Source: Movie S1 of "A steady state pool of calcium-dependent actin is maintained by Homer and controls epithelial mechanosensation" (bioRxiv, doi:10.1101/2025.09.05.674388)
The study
The authors examine calcium and the actin cytoskeleton at the apical junctions of cultured epithelial cells, and test what the scaffold protein Homer does there and in collective cell behaviour.

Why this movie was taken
It is the wound healing migration test, in MDCKII (dog kidney) epithelial cells. Cells were grown to confluence in a culture insert, and the insert was removed to leave a cell-free area (right of each panel). Left column: wild type (WT). Right column: Homer dKO, cells lacking Homer1 and Homer3 after CRISPR/Cas9 editing. Top row: phase contrast, no fluorescent marker. Bottom row: particle image velocimetry (PIV) of the same fields, with local motion vectors coloured by direction (the colour wheel is not in the frames) and the cell-free area masked; the first frame has no vectors. The printed clock runs from 00:00 to 10:30, read here as hours:minutes, which over 43 frames gives about 15 min per frame. Scale bar 200 µm.

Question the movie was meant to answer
How do the sheet edge and the cells within the sheet move over time in WT and Homer dKO monolayers, and how do their directions of motion compare?

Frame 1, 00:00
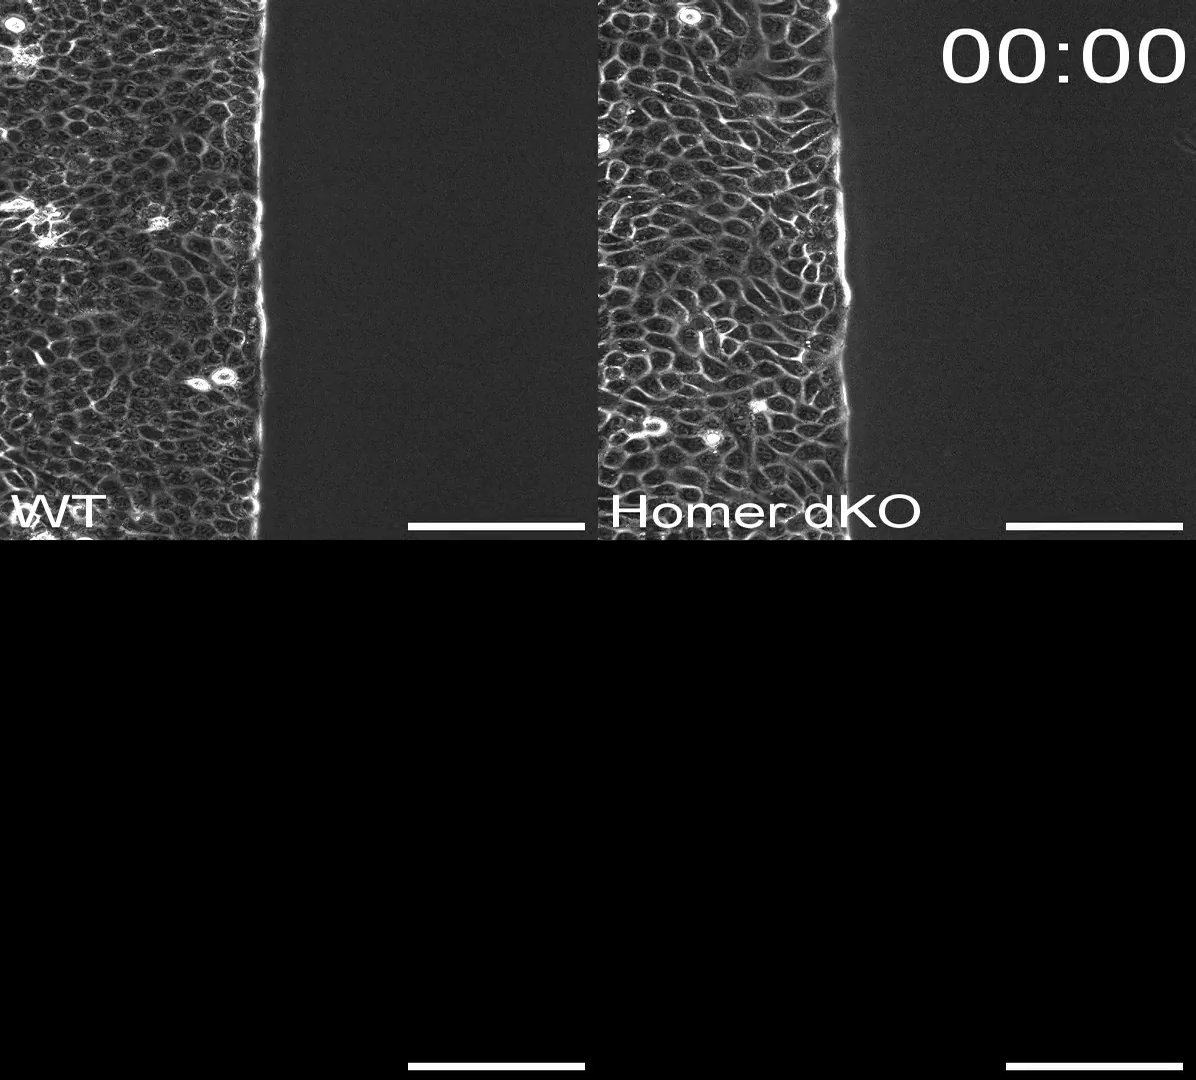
Both panels show an MDCKII epithelium just released from confinement. In such sheets, cadherin junctions join neighbouring cells and connect to actomyosin, so pulling forces pass from cell to cell. From other work, a new free edge lets border cells extend Rac- and Arp2/3-driven lamellipodia; followers crawl too, with cryptic protrusions under the cells ahead, and junctional tension helps align their polarity. Removing an insert exposes free space with little of the injury a scratch causes, so it mainly tests migration and coordination. Homer proteins are scaffolds that, in neurons and muscle, link calcium channels and receptors to partners. Losing Homer1 and Homer3 could therefore alter calcium or actin control at apical junctions, and the test is whether this changes edge advance, the alignment of cell movement, or both.

At time zero neither sheet has visibly begun to spread: both borders are nearly straight, still moulded by the insert, with a phase-bright rim suggesting thick, unspread margins and no broad lamellipodia. WT cells are mostly compact and polygonal, whereas many dKO cells look elongated with brighter outlines. That might reflect altered junctional tension, but density or cell height could also explain it. Motion cannot yet be judged, as PIV needs a second frame.

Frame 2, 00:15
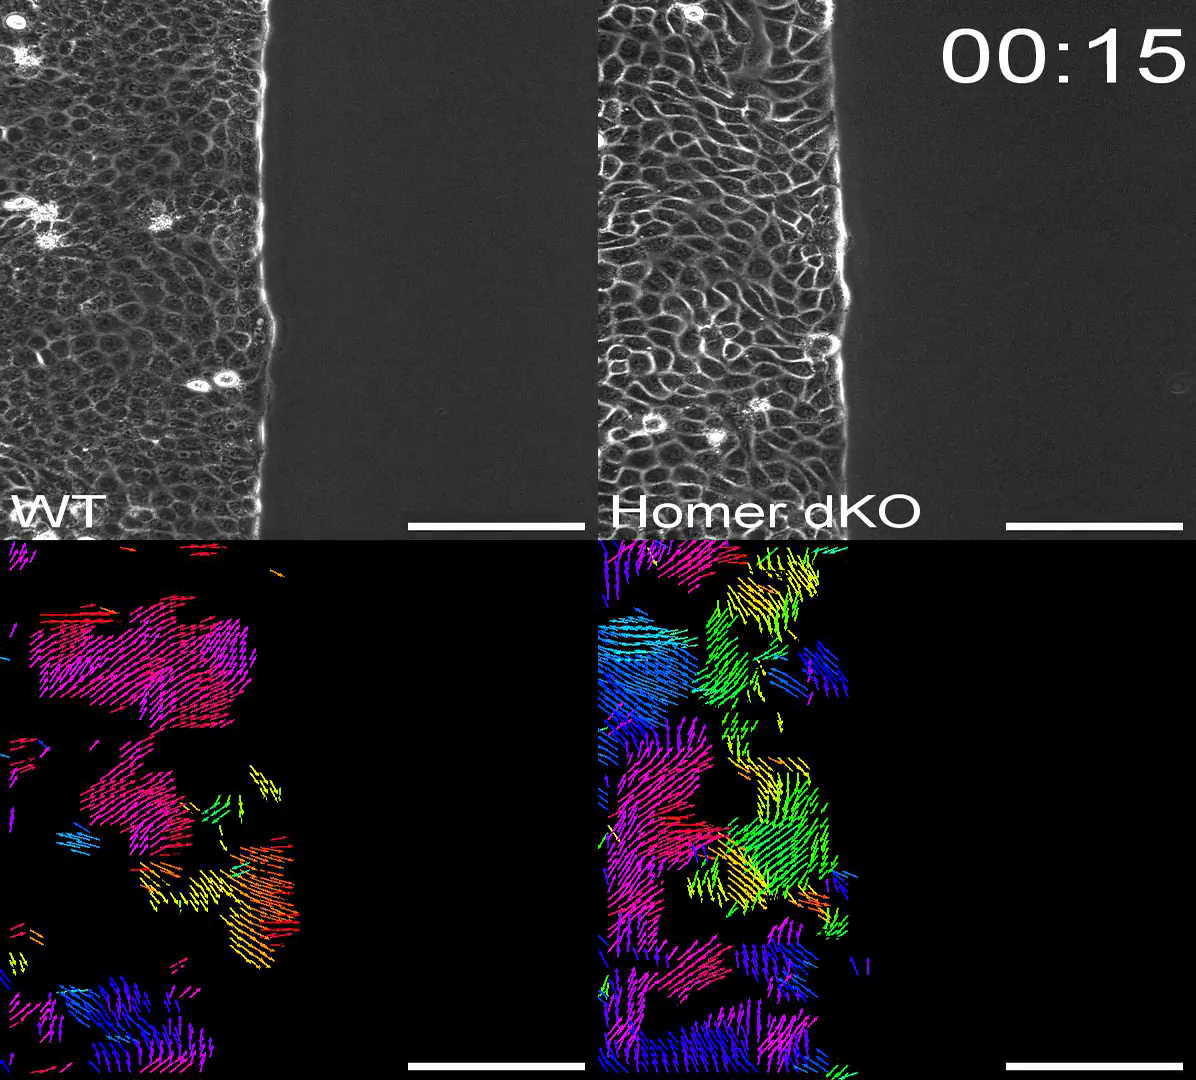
The WT sheet begins to respond locally, with one short stretch of its border bulging slightly into the free space while the rest stays nearly straight. Cells just behind the bulge move outward together, and a larger domain further along the sheet also drifts obliquely toward the gap. Border cells there have probably begun protruding and pulling on their neighbours, although no broad lamellipodium is resolved.

Homer dKO cells are already moving too, but in adjacent patches with conflicting directions: some inner cells head obliquely toward the gap, while others, including a patch close behind the border, move back into the sheet. The border barely advances. Local coupling therefore persists, since neighbours within each patch move together, but no shared outward direction spans the tissue. One interval cannot show whether this reflects Homer loss or ordinary pre-existing swirling, and small focus changes could affect some vectors.

Two neighbouring dKO cells at the border draw together and their rim brightens sharply. No condensed chromosomes or metaphase plate can be seen in them, so a local contraction or retraction from the edge seems likelier than mitosis, though extrusion is possible.

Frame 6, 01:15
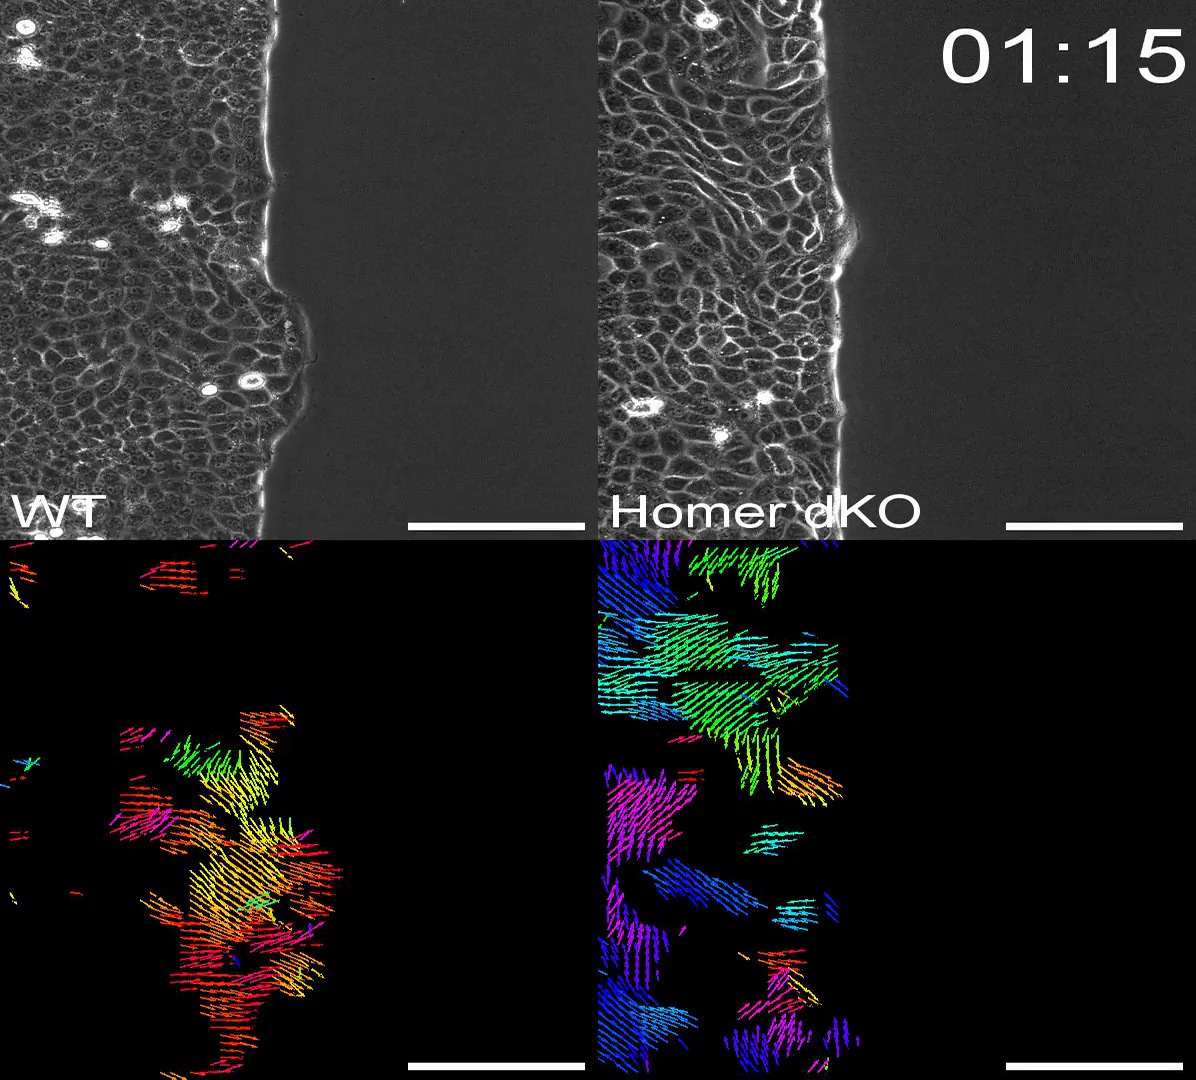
The WT sheet now concentrates its outward movement behind one leading outgrowth. The small bulge has become a broad lobe about 40 µm ahead of the adjoining border, with a thinner, less phase-bright margin, suggesting flattened, lamellipodial front cells. Outward motion first stayed near this front, then over the last half hour spread to cells more than 100 µm behind it. That order fits front cells pulling on followers through their junctions, though followers may also crawl actively. The oblique drift further along the WT sheet vanished within 15 minutes, so my suggestion of early border protrusion there now looks unlikely.

Homer dKO cells are motile but poorly aligned with the gap. Opposing patches persisted for most of the hour, arguing against focus noise. One inward-moving stream now reaches the border, which has pulled back slightly there as many cells behind it elongated. Beside it, a small bulge has formed with local outward movement, so dKO border cells can still protrude.

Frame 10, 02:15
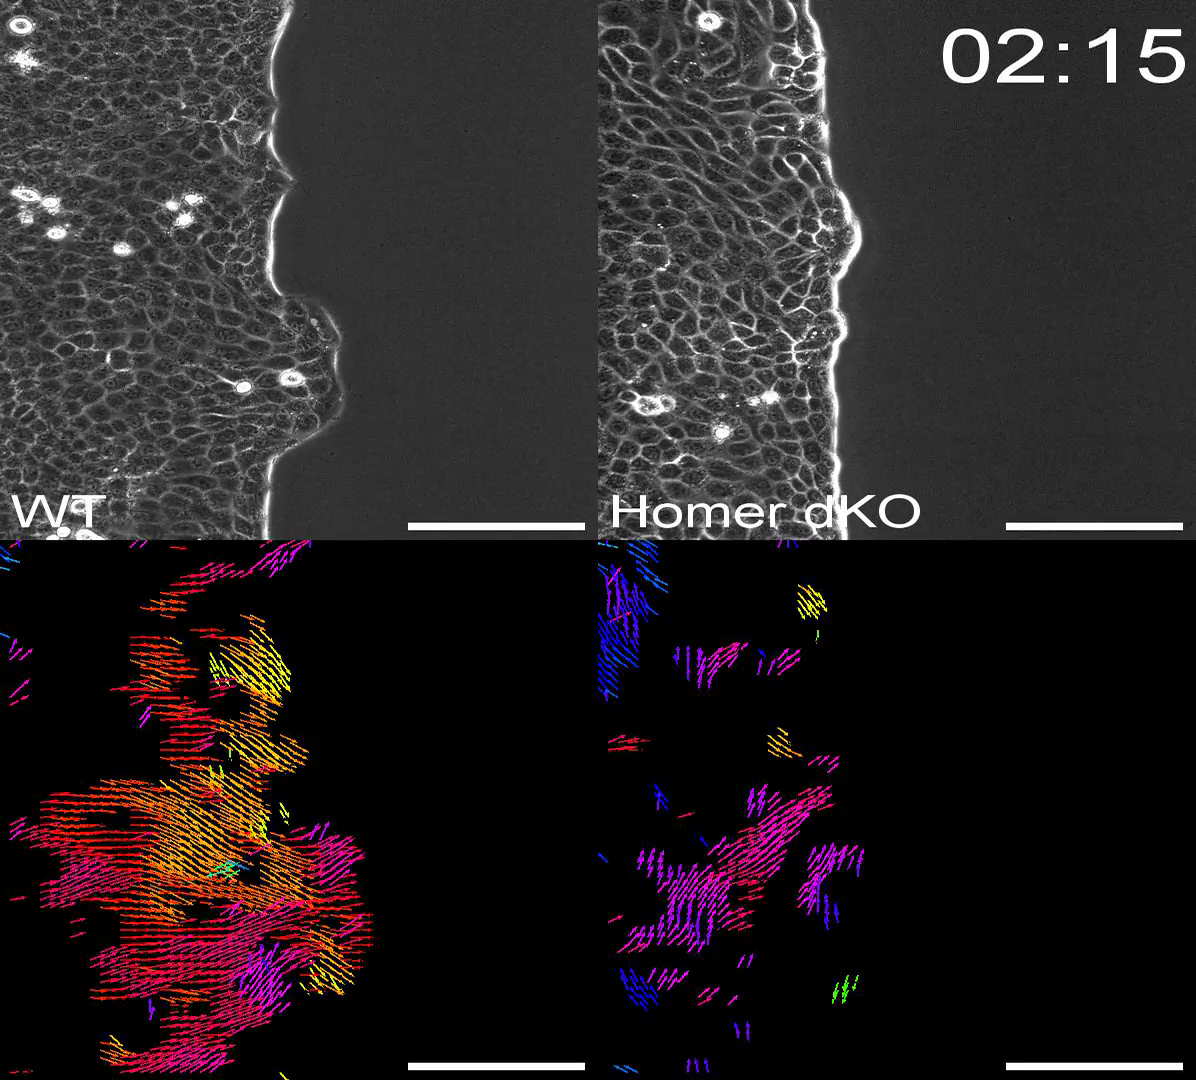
WT cells are now recruited into one collective outflow. The lobe has advanced roughly another 35 µm, and outward movement reaches more than 200 µm behind the border, mostly within the first half hour, before spreading sideways along the margin. Followers converge on the lobe's base and fan out at its front, as expected if front cells draw neighbours through their junctions, though active follower crawling would look similar. The adjoining border is scalloped, with bright concave arcs between points; in other epithelia such arcs often carry tensed actomyosin cables, probably here too.

In the Homer dKO sheet, the bulge loses its spread front. At 01:15-01:45 it still carried a thin, low-contrast margin like a lamellipodium, but by 02:15 this has thickened into a bright rim with almost no advance, so border cells probably started to spread and then pulled back or rounded up. The inward stream fades over the hour, so it was transient and not a fixed reversal of polarity, although the margin at the far end of the field draws back by roughly 10-15 µm. A smaller oblique stream now heads toward the bulge, so dKO neighbours can align outward. Few vectors appear elsewhere, where cells move slowly.

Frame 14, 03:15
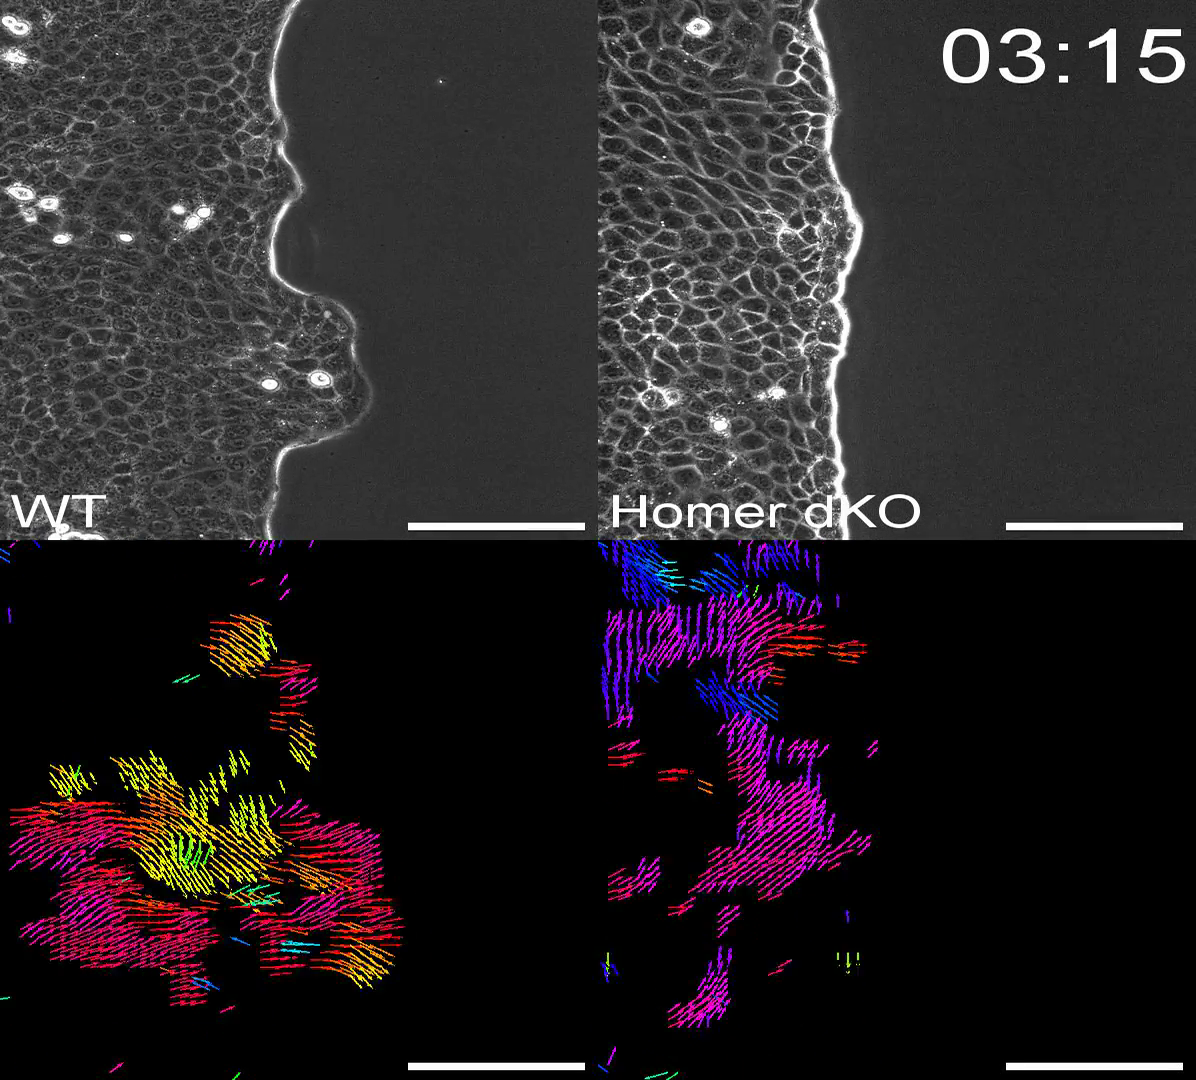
The WT sheet now channels its migration into the lobe. The sideways recruitment of marginal cells mostly lapsed within 15 minutes, so it was only transient. Followers instead move from as far back as the field shows, about 300 µm behind the adjoining border, and those flanking the lobe turn obliquely into its base. The front gains roughly 30 µm, and two bright, rounded cells in the lobe travel about as far, so the cells behind it are moving forward too and the front is not just spreading. The neighbouring concave arc stays nearly put while the point beside it creeps out, as expected if contractile actin restrains the arc, though actin is not imaged.

Homer dKO cells gain coordination, but not a shared outward heading. The oblique stream enlarges and reaches the border, while cells further along move parallel to it or turn back into the sheet. The border still barely moves. Homer loss therefore does not abolish local coupling or motility. What seems weaker is alignment with the free edge, perhaps because border cells provide too little directional pull, although one field cannot exclude ordinary swirling.

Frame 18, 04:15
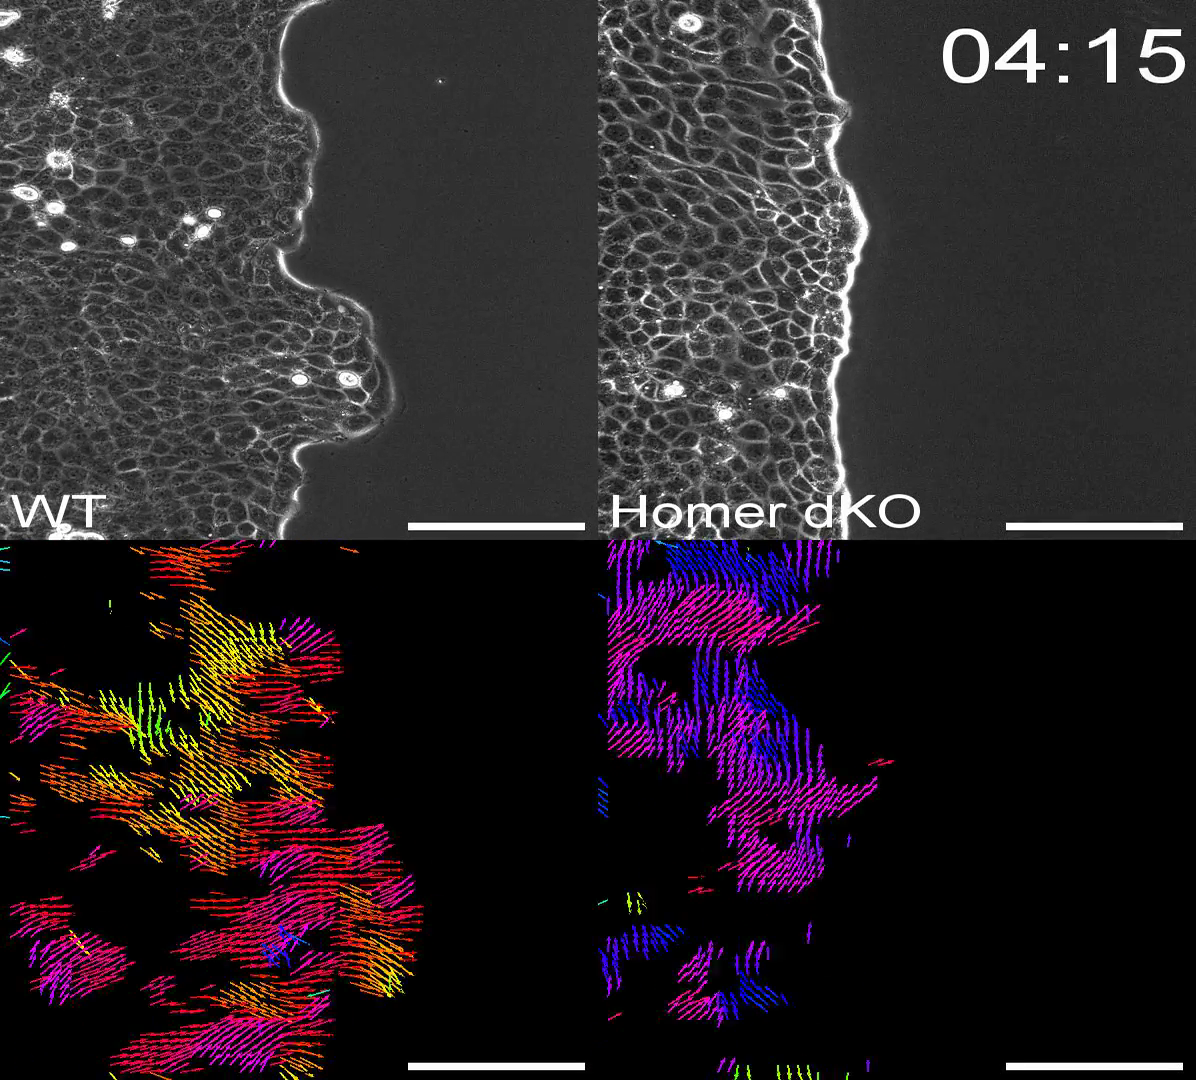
The WT sheet now recruits a second stretch of margin, so the outflow no longer depends on one lobe. Near the neighbouring point, a flat, thin-rimmed protrusion pushes through the bright margin and widens from 03:30 to 04:00. Outward movement there enlarges within 15 minutes, runs along the margin to the lobe by 03:45, then extends deeper into the sheet. That order fits newly protrusive border cells engaging followers through their junctions. This border gains up to about 40 µm, as flat border cells fill much of the concave arc, so any actin restraint there was temporary and the sideways recruitment I called transient has resumed. The lobe keeps its earlier pace, and its rounded cells still travel with the front.

Homer dKO cells join their streams into larger domains, but many move along the border or turn back from it, while others head obliquely outward. The bulge gains only about 10 µm, although a small pointed protrusion appears further along. Local coupling and protrusion thus persist; poor alignment with the edge probably limits advance, but weak traction could contribute.

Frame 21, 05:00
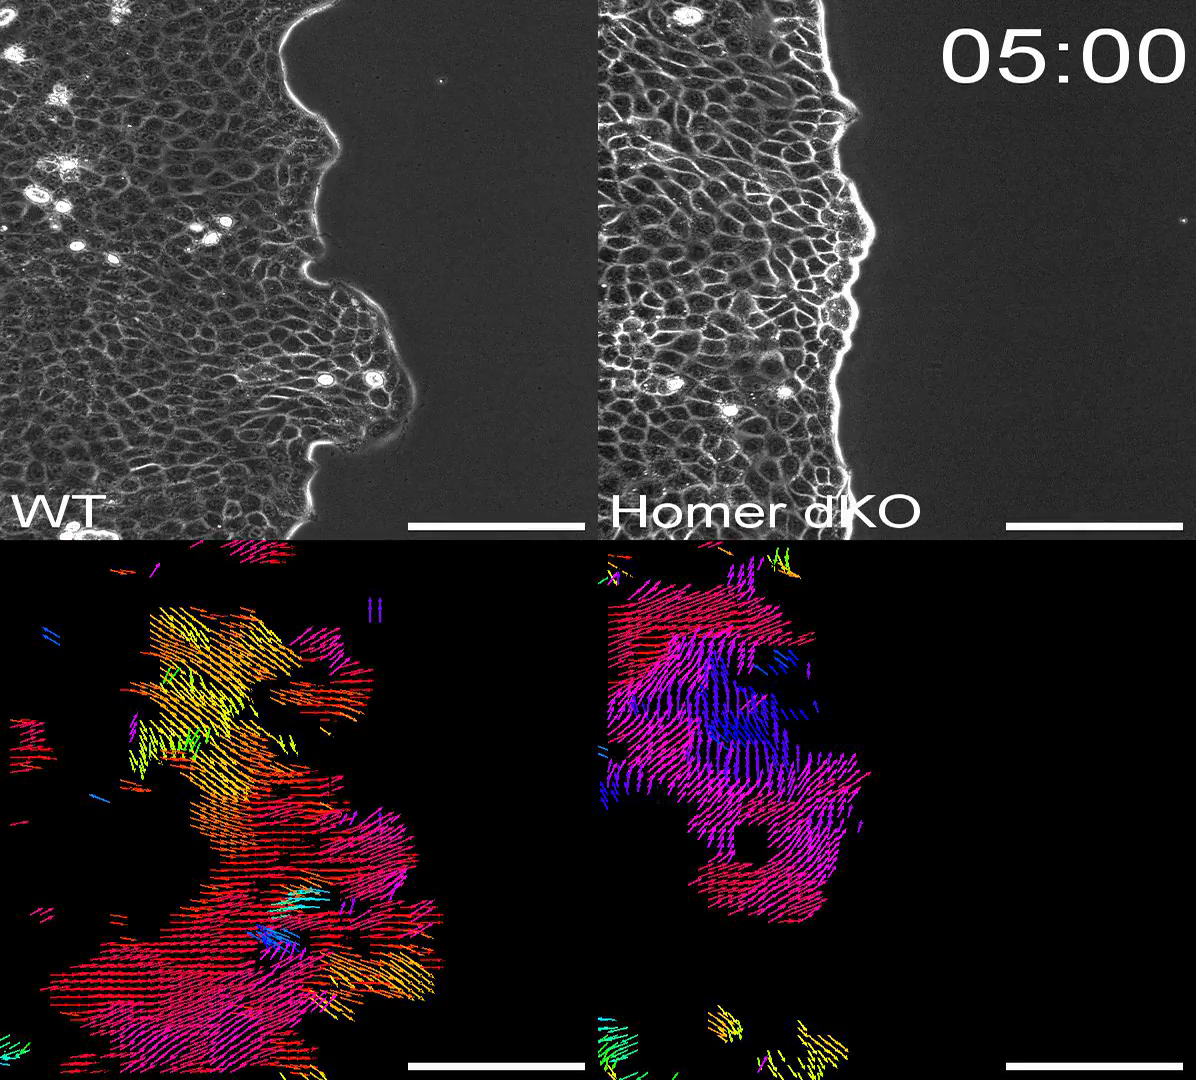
The WT sheet now sustains two outflows that join at the lobe. Behind the lobe, outward movement becomes one broad stream reaching nearly 300 µm behind the adjoining border, and cells at its base are stretched along the flow, as expected if front cells pull on followers. The lobe's front gains about 20 µm, as does the second margin, while the rounded cells in the lobe gain nearly 30 µm, so they close on the front and may be only loosely carried. Some followers behind the second margin briefly move parallel to it at 04:45, then turn obliquely toward the gap and the lobe by 05:00, so their heading is still being corrected.

Homer dKO cells align better with the gap: two outward streams now flank a core moving along the border or obliquely back, while much of the remaining sheet stays slow. Yet the bulge and the pointed protrusion gain only about 10 µm or less. My earlier emphasis on poor alignment therefore looks incomplete; slow follower movement, weak border traction or a restraining margin probably also limits advance, and vector direction alone cannot separate these.

